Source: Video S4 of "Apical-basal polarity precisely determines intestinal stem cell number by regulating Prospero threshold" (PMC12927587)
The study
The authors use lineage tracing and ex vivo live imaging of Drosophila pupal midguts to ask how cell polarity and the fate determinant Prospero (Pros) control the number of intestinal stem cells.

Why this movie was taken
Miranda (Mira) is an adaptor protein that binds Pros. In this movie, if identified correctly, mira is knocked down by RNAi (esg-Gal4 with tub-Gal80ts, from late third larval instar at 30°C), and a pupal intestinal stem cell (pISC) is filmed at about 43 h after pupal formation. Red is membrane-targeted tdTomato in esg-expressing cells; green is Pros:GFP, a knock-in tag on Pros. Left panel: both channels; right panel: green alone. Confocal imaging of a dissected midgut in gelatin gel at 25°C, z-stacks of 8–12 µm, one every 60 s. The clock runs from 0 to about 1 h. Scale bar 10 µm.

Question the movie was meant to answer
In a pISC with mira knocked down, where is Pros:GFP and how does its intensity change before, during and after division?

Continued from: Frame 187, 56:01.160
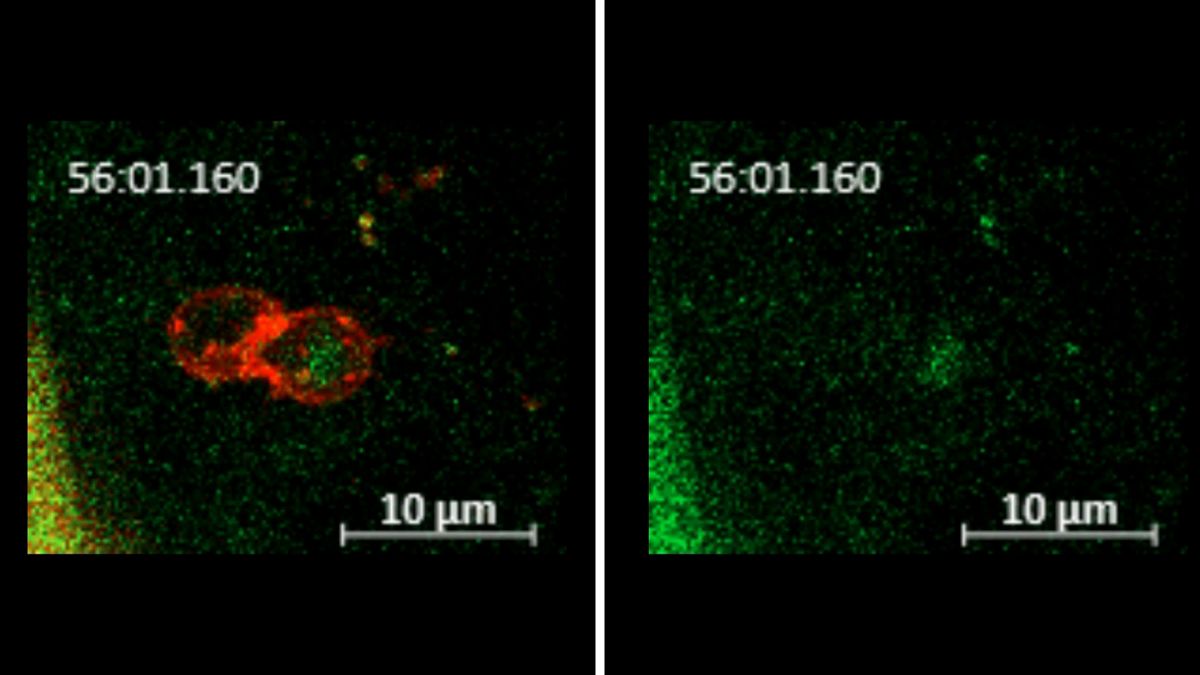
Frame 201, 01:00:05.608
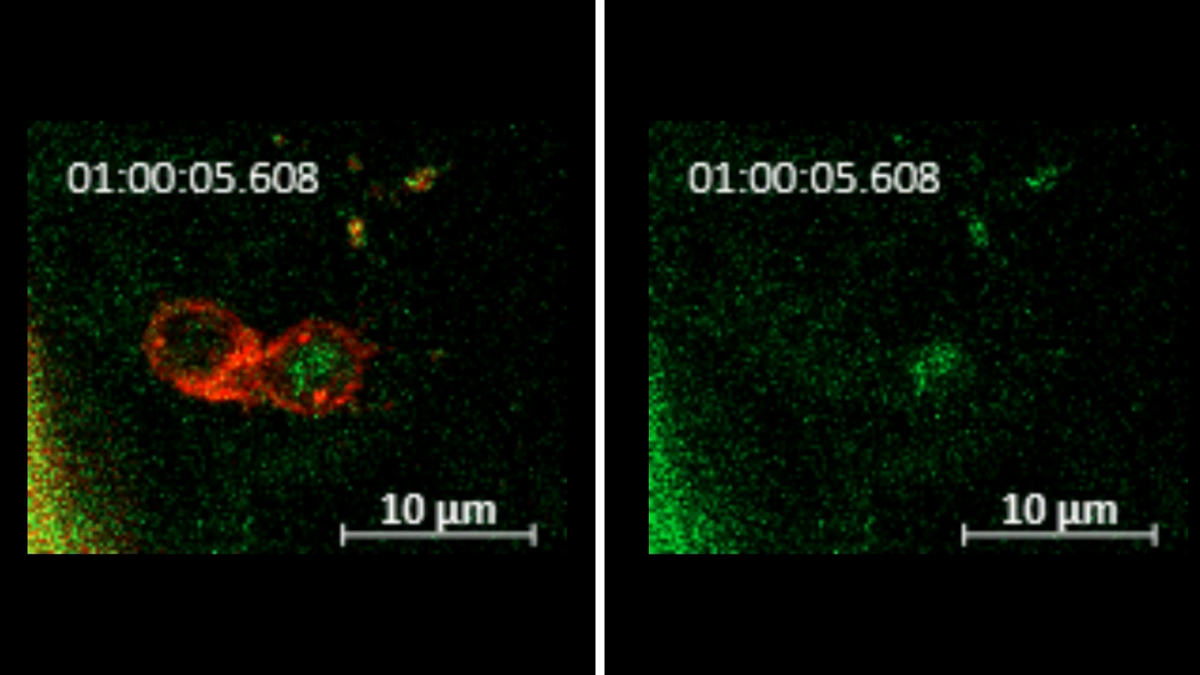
The daughter farther from the neighbouring tissue still concentrates Pros in its probable nucleus about 40 minutes after cleavage. Its Pros:GFP patch, about 3 µm wide, is present at every minute within the membrane-poor interior, shifting in texture but no brighter than at 30–33 min. The sister's equally open interior holds only a slight haze, between about a tenth and a quarter of its sibling's signal above background. Its clearest spot, at 59 min, lies near the tdTomato-rich membrane, where bleed-through is likely.

The pair's broad contact narrows to a short neck by 59–60 min, and each daughter looks rounder. The cells may be reducing adhesion or remodelling their junction, though turning could contribute, and abscission cannot be judged. Membrane also spreads along the sister's side of the contact, perhaps as folded surface or vesicles.

Overall, Pros formed no sharp crescent before division, only a dispersed haze with a shallow bias toward the future Pros-rich side. It was unequal at cleavage and then gathered in one nucleus, with little change in the total. This points to sharing and concentration of existing Pros, and to a polarity that mira knockdown may weaken without abolishing; one cell cannot show how Mira loss changes the usual outcome.

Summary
A pISC can enlarge the stem cell pool or found an enteroendocrine lineage, and Pros, normally carried by its adaptor Mira, promotes the latter. For the first 19 min the pISC stayed round, about 7 µm across, keeping a spike and opposite tufts. Its Pros:GFP was a faint haze through the cell, and from about 8 min it was roughly twice as strong near the cortex away from the neighbouring tissue as near the cortex facing it. At least the end of this phase was mitosis, although no DNA or spindle was labelled. The cell elongated at 20 min and was deeply cleft at 21 min, as expected of a contractile actomyosin ring, giving two similar-sized daughters that stayed attached. The daughter farther from the tissue already held more Pros at 21–23 min. The daughters' cortices bulged transiently at 24–26 min, a larger lobe lasted from 27 to 38 min, and membrane gathered at their contact. Pros:GFP became a compact patch from 27–28 min in the farther daughter, probably in its re-forming nucleus. It persisted, with fluctuations, until 60 min without a steady rise, while the sister stayed near background. By then the contact had narrowed to a short neck.

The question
The movie answers this for one cell. Before cleavage, Pros:GFP was weak, steady and mostly dispersed, with no nuclear focus (0, 8 and 17 min). Its rim was partly membrane bleed-through, but the bias away from the tissue was not shared by the membrane marker. In a companion pISC recording from the same study, probably without this knockdown, Pros instead forms a sharp one-sided crescent with little signal in the cell's middle or on the opposite cortex. During cleavage (21–23 min) the farther daughter's interior held clear Pros and its sister's almost none. Afterwards Pros concentrated in the farther daughter, probably in its nucleus (28–60 min; see 32 and 60 min), about doubling the local peak. Summed over the cell and then its daughters, Pros:GFP changed by only about 15%, so most of the patch is existing Pros gathered together; modest synthesis balanced by loss is not excluded. Dispersed Pros without a sharp crescent fits a weakened Mira tether, but the low signal, the unconfirmed genotypes and the single cell limit that conclusion.

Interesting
1. The daughters differed in Pros despite mira knockdown, from cleavage onward, and the richer one formed where the mother's haze was slightly stronger. This could reflect residual Mira or a Mira-independent route that biases Pros weakly. I am fairly confident of the difference and less so of the bias before division. Measuring Pros through whole z-stacks in many mira-null and control pairs, with photoconvertible Pros to separate old from new protein, would test it.

2. The spike and opposite tufts persisted through rounding and ended near the cleft, so the cell divided across the line joining them. In some cultured cells, retraction fibres orient the spindle along their axis; here they may not. My confidence is low from one cell. Labelling spindle and integrins, then cutting fibres with a laser, would test their influence.

3. A membrane-rich mass formed at the daughters' contact by about 26 min, spread into a band by 39 min, then became compact again. A similar mass appears after cleavage in the companion recording, so it is probably not caused by losing Mira. It could be vesicle delivery or folded membrane during abscission or junction building. The accumulation is clear; its identity is not. Rab11, septin and E-cadherin reporters would distinguish these.

